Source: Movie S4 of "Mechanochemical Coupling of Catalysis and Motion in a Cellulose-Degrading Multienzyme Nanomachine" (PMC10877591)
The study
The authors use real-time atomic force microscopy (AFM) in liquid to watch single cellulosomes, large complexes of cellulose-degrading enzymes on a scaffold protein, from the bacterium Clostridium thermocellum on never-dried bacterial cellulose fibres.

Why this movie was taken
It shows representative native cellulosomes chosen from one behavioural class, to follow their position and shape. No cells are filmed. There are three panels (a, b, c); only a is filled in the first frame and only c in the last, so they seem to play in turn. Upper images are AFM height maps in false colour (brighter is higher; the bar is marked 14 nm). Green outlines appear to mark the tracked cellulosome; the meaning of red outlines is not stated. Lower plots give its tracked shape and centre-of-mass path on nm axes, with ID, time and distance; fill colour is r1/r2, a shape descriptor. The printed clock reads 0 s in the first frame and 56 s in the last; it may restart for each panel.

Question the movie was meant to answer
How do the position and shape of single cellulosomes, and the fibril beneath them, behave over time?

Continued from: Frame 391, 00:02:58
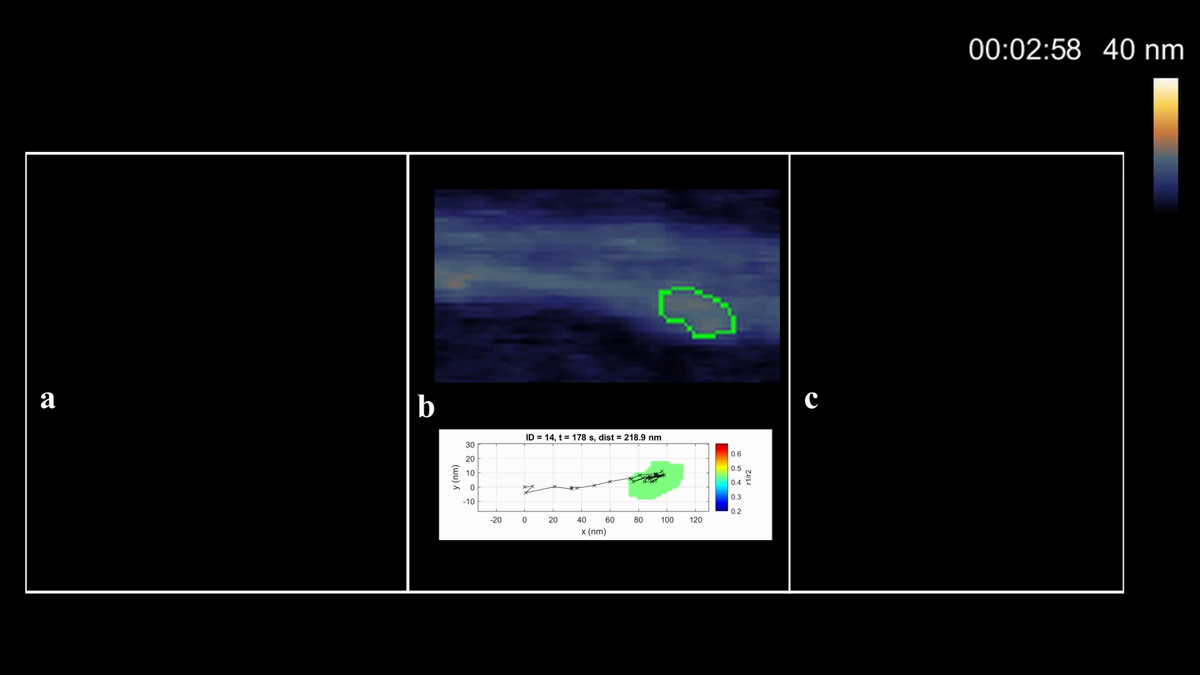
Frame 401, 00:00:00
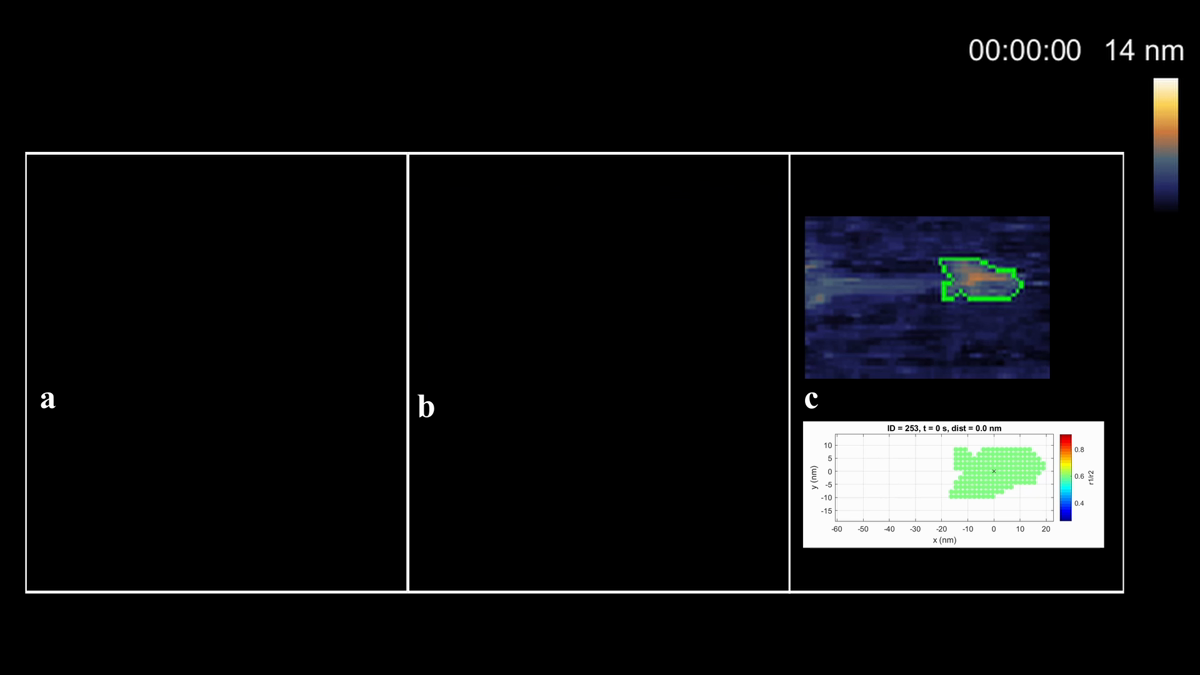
A third native cellulosome begins its track where a thin cellulose fibril appears to end, so the second track stops here without showing whether that complex later moved or detached. The fibril runs up to one side of the complex, fading as it approaches, and is barely detectable beyond the other. An end would offer free chain ends to exoglucanases such as Cel48S, and the missing stretch could have been degraded earlier; it could also be a natural end or a fibril dipping from view.

The footprint is about 37 by 20 nm, similar in length to the first complex but rounder (r1/r2 about 0.6). On the fibril side it splits into two short lobes around a notch, possibly modules on flexible linkers straddling the strand, though scan noise could roughen this edge. The tallest material forms a ridge along the fibril direction.

With the height scale back at 14 nm, thinning should be easier to detect than on the broad fibre. Neither movement nor thinning can be judged yet.

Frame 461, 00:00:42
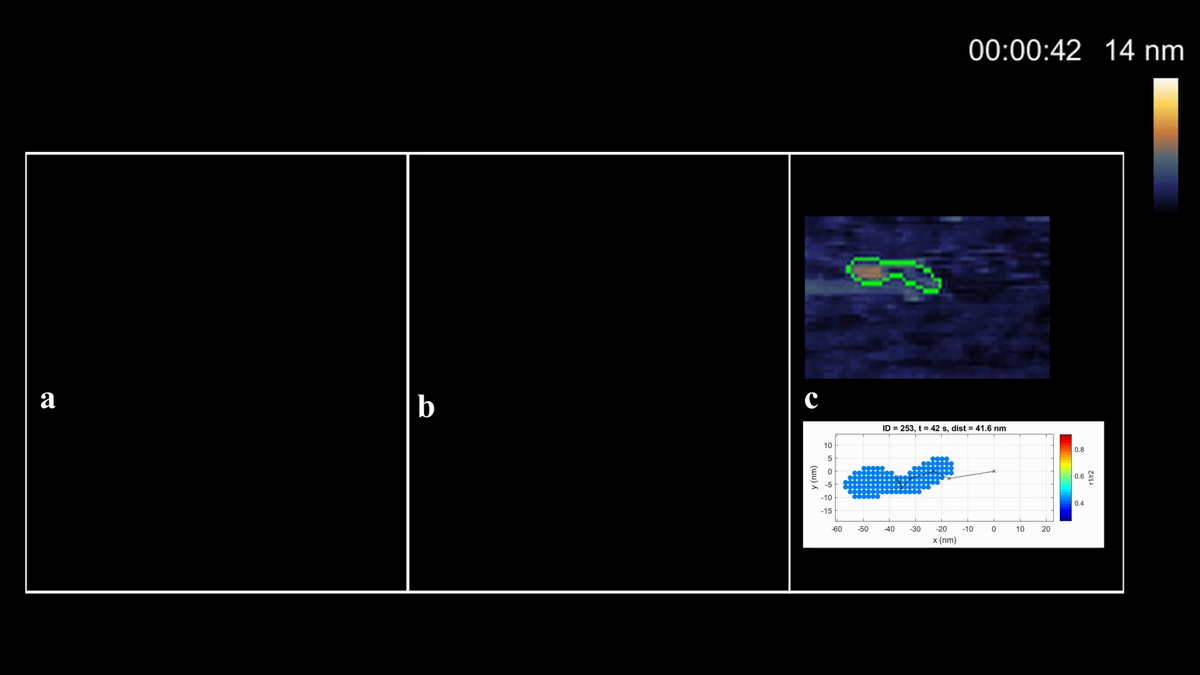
The third cellulosome moves onto the fibril it faced, then slows. By 7 s both ends advance nearly 20 nm, a whole-body shift. By 14 s the front holds while the rear closes up about 10 nm (r1/r2 about 0.7). Front-first reaching returns between 21 and 28 s. The centre covers 33 nm in 21 s but only 8 nm in the next 21 s. Its last step, about 1 nm, is a stretch in both directions (r1/r2 just under 0.4), with the tallest material in front and a low tail behind, probably modules on flexible linkers still holding cellulose.

The fibril itself, about 2-3 nm high, keeps its detectable end at nearly the same place from 0 to 42 s, and from 21 s the main body lies largely along its side. The complex has therefore moved alongside existing cellulose, with no resolvable retreat of the end. At 14 s a low, elongated body appears on the vacated site, partly where the surface was bare at 7 s, and is outlined separately as a "sitting" object by the convention of a companion movie. It breaks into faint patches and is nearly gone by 42 s. It could be shed subunits, another bound enzyme or a loose strand swinging into view, so it does not show that the complex digested the fibril behind it.

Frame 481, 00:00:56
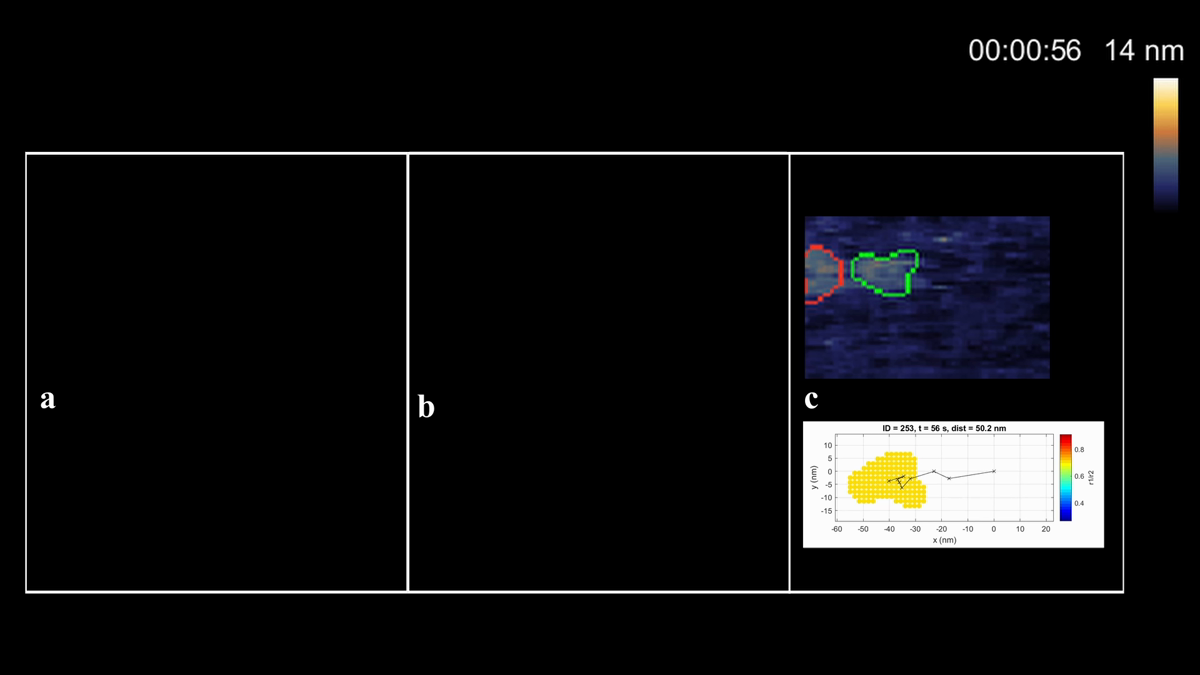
The third complex appears to divide or spread into two parts, so its identity becomes uncertain. At 42 s its tallest material formed the front of the tracked body; by 49 s tall material lies farther along the fibril, outside the outline, which now holds only a low, rounded remnant (r1/r2 near 0.9). The 2-3 nm backward step is therefore probably a change in what was tracked, not retreat.

By 56 s the tall peak is gone and two lower bodies lie in line, the forward one outlined separately. The tracked body's front reaches about 10 nm ahead while its rear holds, moving its centre 6 nm. Flexible linkers may have let one complex flatten and stretch until its middle fell below detection; loss of subunits or arrival of a second cellulosome is also possible.

The original start site stays bare. By 56 s the fibril ahead is also less distinct, about 2 nm high between and beneath the bodies, but they overlap it, so thinning cannot be separated from cover and scan noise.

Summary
Cellulosomes bind cellulose through a carbohydrate-binding module, while flexible linkers let scaffold-held enzymes rearrange over the surface. Three native complexes elongated, compacted and shifted along their substrate, each in its own way.

The first slid along a thin fibril without reversing at any sampled point, covering 86 nm by 42 s with r1/r2 cycling between compact and stretched. The ridge it crossed dropped from about 7 to 5 nm and split into strands, with little change in total cross-section.

The second, on a broader fibre, advanced in bursts. Between 29 and 41 s its front reached out, then its rear pulled up over 30 nm. After about 62 s it was held near one site until 178 s, still reaching and rounding. Its path reached 218.9 nm, but net advance was only about 90 nm. During the stall the fibre margin behind it retreated by about 8 nm, while the main ridge stayed intact.

The third moved onto the fibril it faced, covering 33 nm in 21 s, then slowed alongside it. By 56 s two low bodies lay in line, making its identity uncertain.

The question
The movie answers the question partly. Position and shape are answered clearly for three chosen molecules: cellulosomes move along the fibre axis in uneven steps while changing shape, and motion can give way to confined rearrangement (second complex, 29-41 s against 62-178 s). Reshaping alone therefore does not ensure travel.

The fate of the fibril differs between tracks. The best-resolved loss is on the broad fibre, where an edge strip along the second complex's track disappeared, mostly after 99 s. The first fibril frayed without clear loss of material, and the third kept its detectable end in place to 42 s. Fraying and local loss fit earlier AFM, in which native cellulosomes cut locally and loosened fibrils became mobile (PMC8576811), but removal by the tip or by other enzymes remains possible. Further bodies outlined as "sitting", by a companion movie's convention, were present on the first and third tracks. With no inactive control, the movie cannot establish that catalysis drives motion.

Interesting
1. Front-first reaching led to rear pull-up at 29-41 s, but later reaches failed (128-137 s, 170-178 s). Advance may require forward modules to gain a lasting hold. Confidence is moderate, limited by outline error and 4-7 s sampling. Faster AFM of complexes with shortened linkers or a mutated binding module would test it.

2. The second complex stalled while staying mobile in shape, and the fibre edge just behind it was lost at the same time. Slow local cutting could link the two, but scarce chains ahead or tip damage are alternatives. It also differs from a "sitting" complex in a companion movie, which stayed fairly round and covered 47 nm of path in 383 s, though at slower sampling. The stall and edge loss are well supported; their cause is not. Catalytically inactive complexes imaged at the same tip force would help separate these.

3. Travel and degradation may be only loosely coupled. The longest smooth run left a split but little-reduced fibril, while clear loss came beside a stalled complex. Earlier AFM put the local reach of a native cellulosome at about 30 nm, and the lateral runs of its dispersed enzymes near 18 nm (PMC8576811), both shorter than the 86 nm run. Confidence is low with three molecules. Comparing fibre volume before and after many passes, with and without Cel48S activity, would test it.

